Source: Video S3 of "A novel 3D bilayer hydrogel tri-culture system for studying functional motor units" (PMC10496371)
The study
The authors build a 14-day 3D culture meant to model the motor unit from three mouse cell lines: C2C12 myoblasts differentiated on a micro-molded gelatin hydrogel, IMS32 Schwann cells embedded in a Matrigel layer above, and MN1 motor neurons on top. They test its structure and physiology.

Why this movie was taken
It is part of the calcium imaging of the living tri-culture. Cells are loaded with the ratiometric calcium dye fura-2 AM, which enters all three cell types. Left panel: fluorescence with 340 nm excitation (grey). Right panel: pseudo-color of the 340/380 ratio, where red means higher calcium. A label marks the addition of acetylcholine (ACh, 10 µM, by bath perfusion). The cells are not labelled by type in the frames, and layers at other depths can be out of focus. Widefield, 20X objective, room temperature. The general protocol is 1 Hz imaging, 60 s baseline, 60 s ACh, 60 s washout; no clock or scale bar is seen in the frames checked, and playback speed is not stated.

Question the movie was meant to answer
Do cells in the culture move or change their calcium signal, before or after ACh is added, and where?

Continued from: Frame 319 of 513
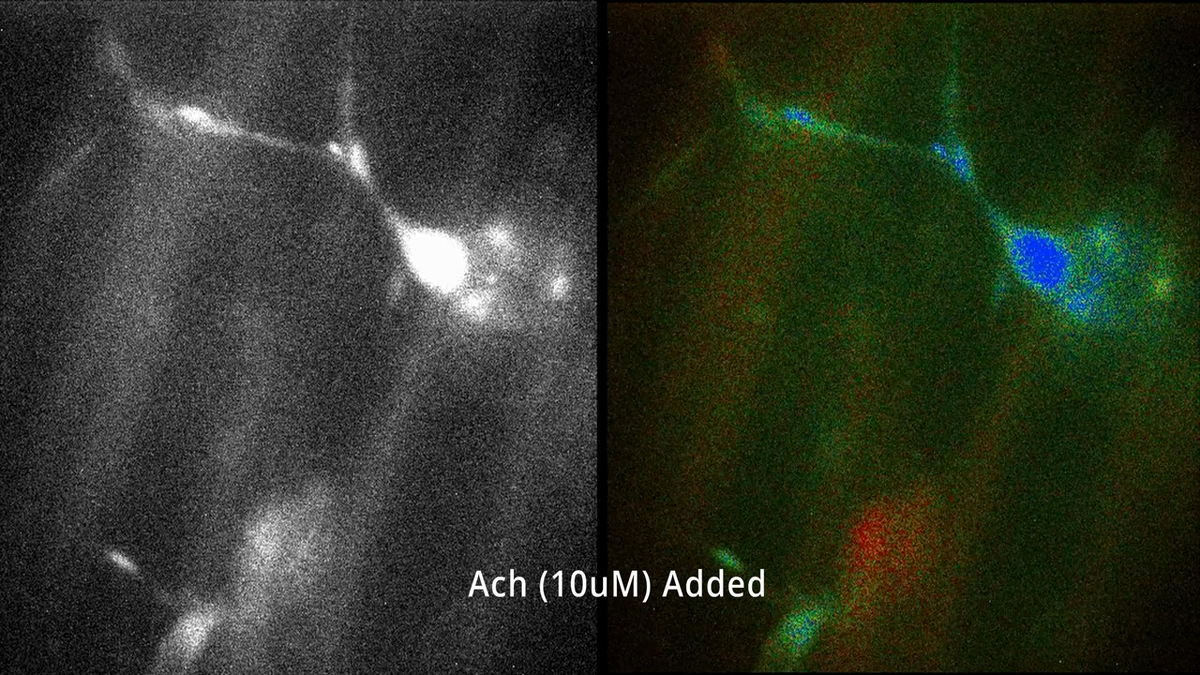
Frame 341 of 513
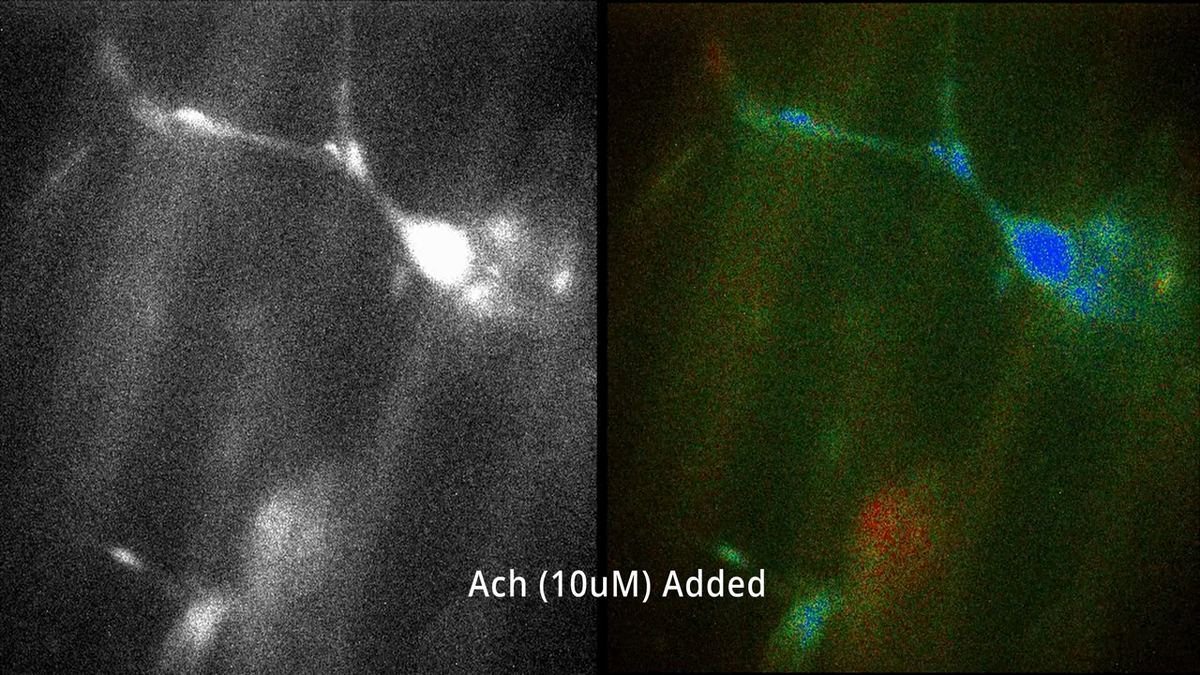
The myotubes do most of their relaxing here, with ACh still labelled as present and no second response. The blurred body recovers most of its remaining displacement toward the large cell, and the lower cell and large cell follow, leaving only a small offset. The far process swelling eases back from the opposite side. The band beneath the far end of the process falls from about three quarters to less than half of its rise in ratio, so calcium and tension decline together and the Matrigel springs the cells back.

The blurred body's ratio also falls, although it stays the highest in view. The lower cell loses part of its modest rise over the same frames, following the muscle closely enough that either a small response of its own or muscle light would fit. Declining calcium before any labelled washout would suit receptor desensitisation or ACh breakdown with continued calcium reuptake. The brief twitches seen before ACh have not come back, so the muscle is not simply returning to its earlier activity. The large cell's core stays low.

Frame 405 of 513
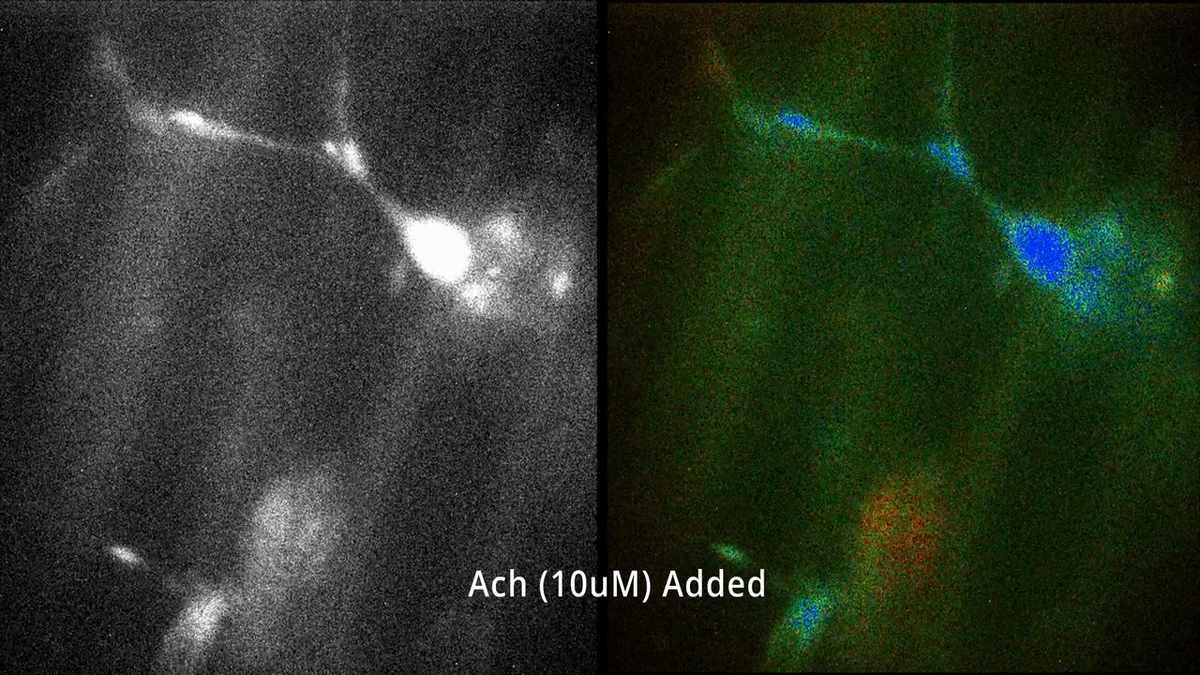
The probable myotubes keep drifting back toward rest under the ACh label, and calcium also continues to fall in the blurred body. Its high-ratio area gradually thins into a mix of high and intermediate values, although it still has the highest ratio in view. The band beneath the far end of the long process loses most of its remaining raised ratio, down to about a tenth of its rise. This slow decay without a second rise fits calcium reuptake outpacing a fading receptor drive, but the movie does not separate desensitisation from loss of ACh, and bleaching or background change could add to it.

The mechanical recoil finishes about midway through: the blurred body, lower cell and large cell return close to their places before ACh and then almost hold still. The lower cell's modest ratio rise is gone by then. The fibre-like band persists at 340 nm, so its visibility alone does not indicate continuing activation. The large cell's core stays low, with no delayed response, and no spontaneous twitch reappears.

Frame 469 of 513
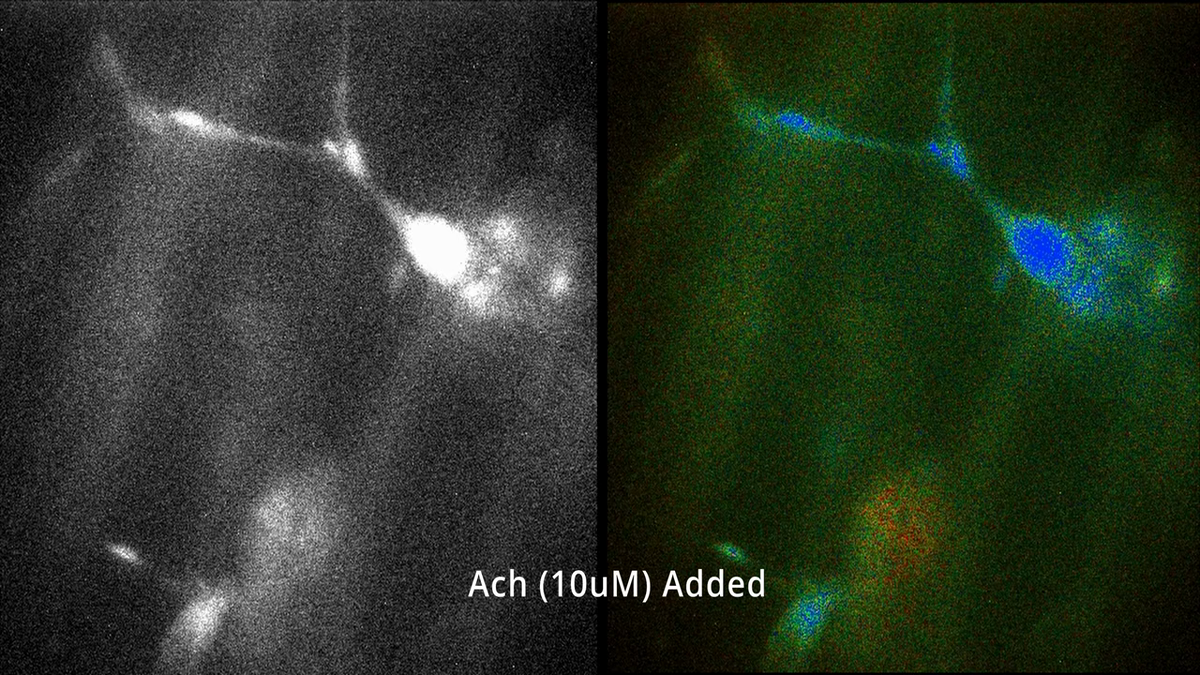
The probable myotubes finish their ACh response and settle at rest, with no new contraction while the label stays on. The band beneath the far end of the process returns to its ratio just before the ACh rise, and the blurred body, lower cell and large cell hold their places, so the Matrigel's recoil is over. The spontaneous twitches that marked the culture before ACh do not return. Lasting desensitisation, depolarisation that keeps the fibres refractory, or fatigue could each silence them, but none is tested.

The blurred body still has the highest ratio, falling slowly and steadily to near its level just before the ACh rise, though above that of the early baseline. Not all of this is calcium clearance: the process, the cluster and cell-poor areas also drift toward lower ratio over the same frames, which suggests bleaching or changing background. A brief brightening of the whole background comes and goes with no matching ratio response, so it is illumination rather than muscle. The large cell's core shows no delayed response.

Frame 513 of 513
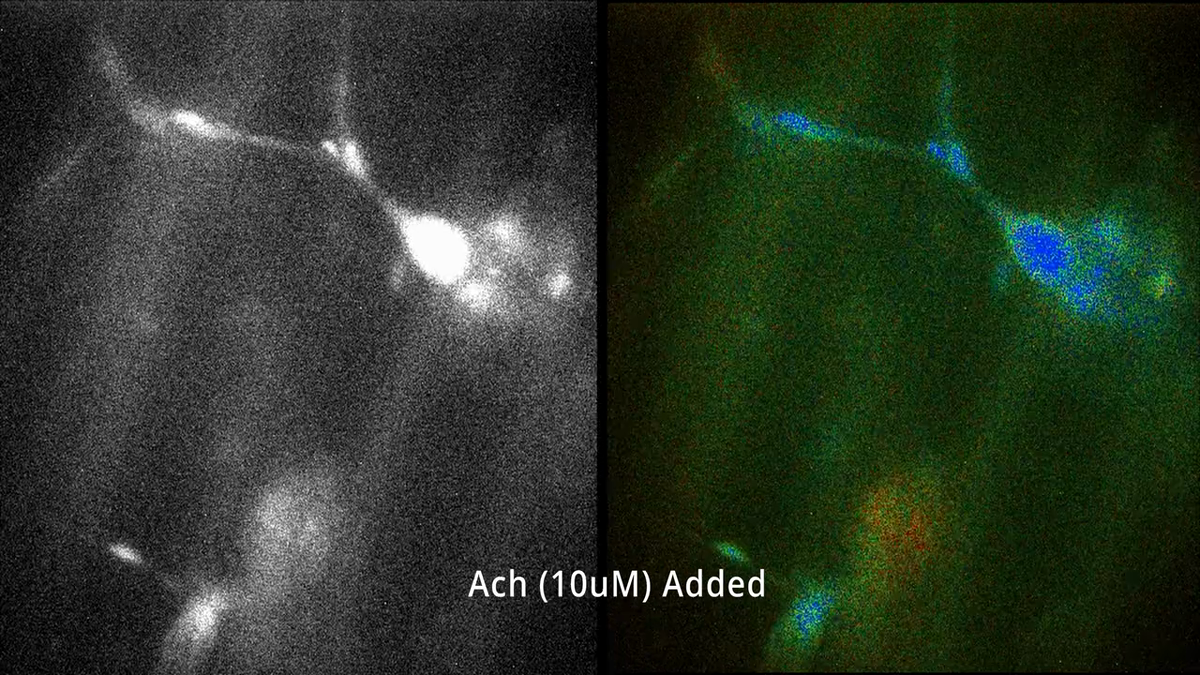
The culture ends quiet, with no second contraction, calcium rise or spontaneous twitch while the ACh label is still shown. The cells hold their places, and the blurred body's ratio barely changes, staying the highest in view. Late on, the large cell's core becomes slightly less low in ratio, back to about its level before ACh; in a saturated cell with no movement this is not a response.

Over the whole movie the muscle layer shows three kinds of activity: brief spontaneous twitches with small calcium transients, a held contraction with a moderate calcium rise just before ACh, and a larger, slower ACh response that relaxes before any labelled washout. The blurred body and the broad bands take part in all three, so they probably belong to the same muscle. The silence afterwards suggests that ACh exposure suppressed spontaneous firing, but without a washout or vehicle control this stays a guess. The large, possibly neuronal cell keeps a low-ratio core throughout; saturation and uncertain identity mean this cannot show that motor neurons ignore ACh. Since ACh was bath-applied, synaptic transmission is not tested.

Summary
In a motor unit, ACh opens nicotinic receptors on muscle, and depolarisation triggers calcium release and shortening. Bath ACh skips nerve release, so this movie tests receptor responsiveness rather than synapses. No clock is shown, so times are frame numbers.

From frame 1 to about 218, before ACh, the myotubes probably twitch on their own. More than a third of the imaged time points catch nearby cells jumping and recoiling, often with a small, brief ratio rise in the muscle bands and blurred body. The authors' "Spontaneous Contraction" label, from frame 133, names this activity but not its start. From about frame 219 to 255 the twitches give way to a held contraction with a moderate calcium step. The ACh label appears at frame 253; the held contraction releases by frame 258, and a new, larger rise begins near frame 264. The far process swelling is pulled first (269–275), then the blurred body, lower cell and large cell, which are furthest displaced around frames 293–303. Calcium in the main band falls by frame 319, most recoil is over by 341, and the response has ended by 405–469. The twitches do not return. The large, perhaps neuronal, cell keeps a low-ratio core.

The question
Yes, cells move and change calcium both before and after ACh. Before it, the large cell, spindle-shaped cell, lower cell and especially the blurred body jump along the fibre direction, while the far process swelling barely moves; the bands beneath the far end of the process and the blurred body carry the calcium rises (compare frames 180 and 183, and 218 and 226). After ACh the same regions rise several times more than in a twitch and the blurred body moves nearly the width of the large cell (frames 263, 281 and 300), with reversal in frames 319–366. Blur, unlabelled cell types, a single trial, no vehicle control and a step in illumination at frame 291 limit certainty. Flow or focus change could contribute, and synaptic drive is not tested.

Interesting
1. Spontaneous twitches stopped after ACh and stayed absent to frame 513, although calcium had recovered. Receptor desensitisation alone need not silence fibres that fire by themselves; loss of neuronal drive through nicotinic receptors, sodium-channel inactivation or fatigue could. Confidence in the silence is high; in its cause, low. Washout, a vehicle control, curare before ACh, and electrical pacing afterwards would separate these.

2. A held contraction with raised calcium came just before the ACh label and released just after it (frames 219–258). It could be a spontaneous burst of fused twitches, or a reaction to the perfusion change. Confidence in the event is high; in its cause, low. Faster imaging and a mock solution switch would test it.

3. The lower cell beside the blurred body rose modestly in ratio with the ACh response, even when its movement was followed, and recovered by frame 366. It may be a Schwann cell: ACh raises calcium in adult terminal Schwann cells, although not in neonatal ones (PMC5798932). Stray muscle light could mimic it. Confidence is low. S100 staining, cell-specific calcium indicators, and ACh with contraction blocked by a myosin inhibitor would help. In the companion ACh recording (Video S4), a compact, brightly loaded cell body also rose in ratio while two bright neighbours stayed low, so responses outside the bands seem to vary between cells.

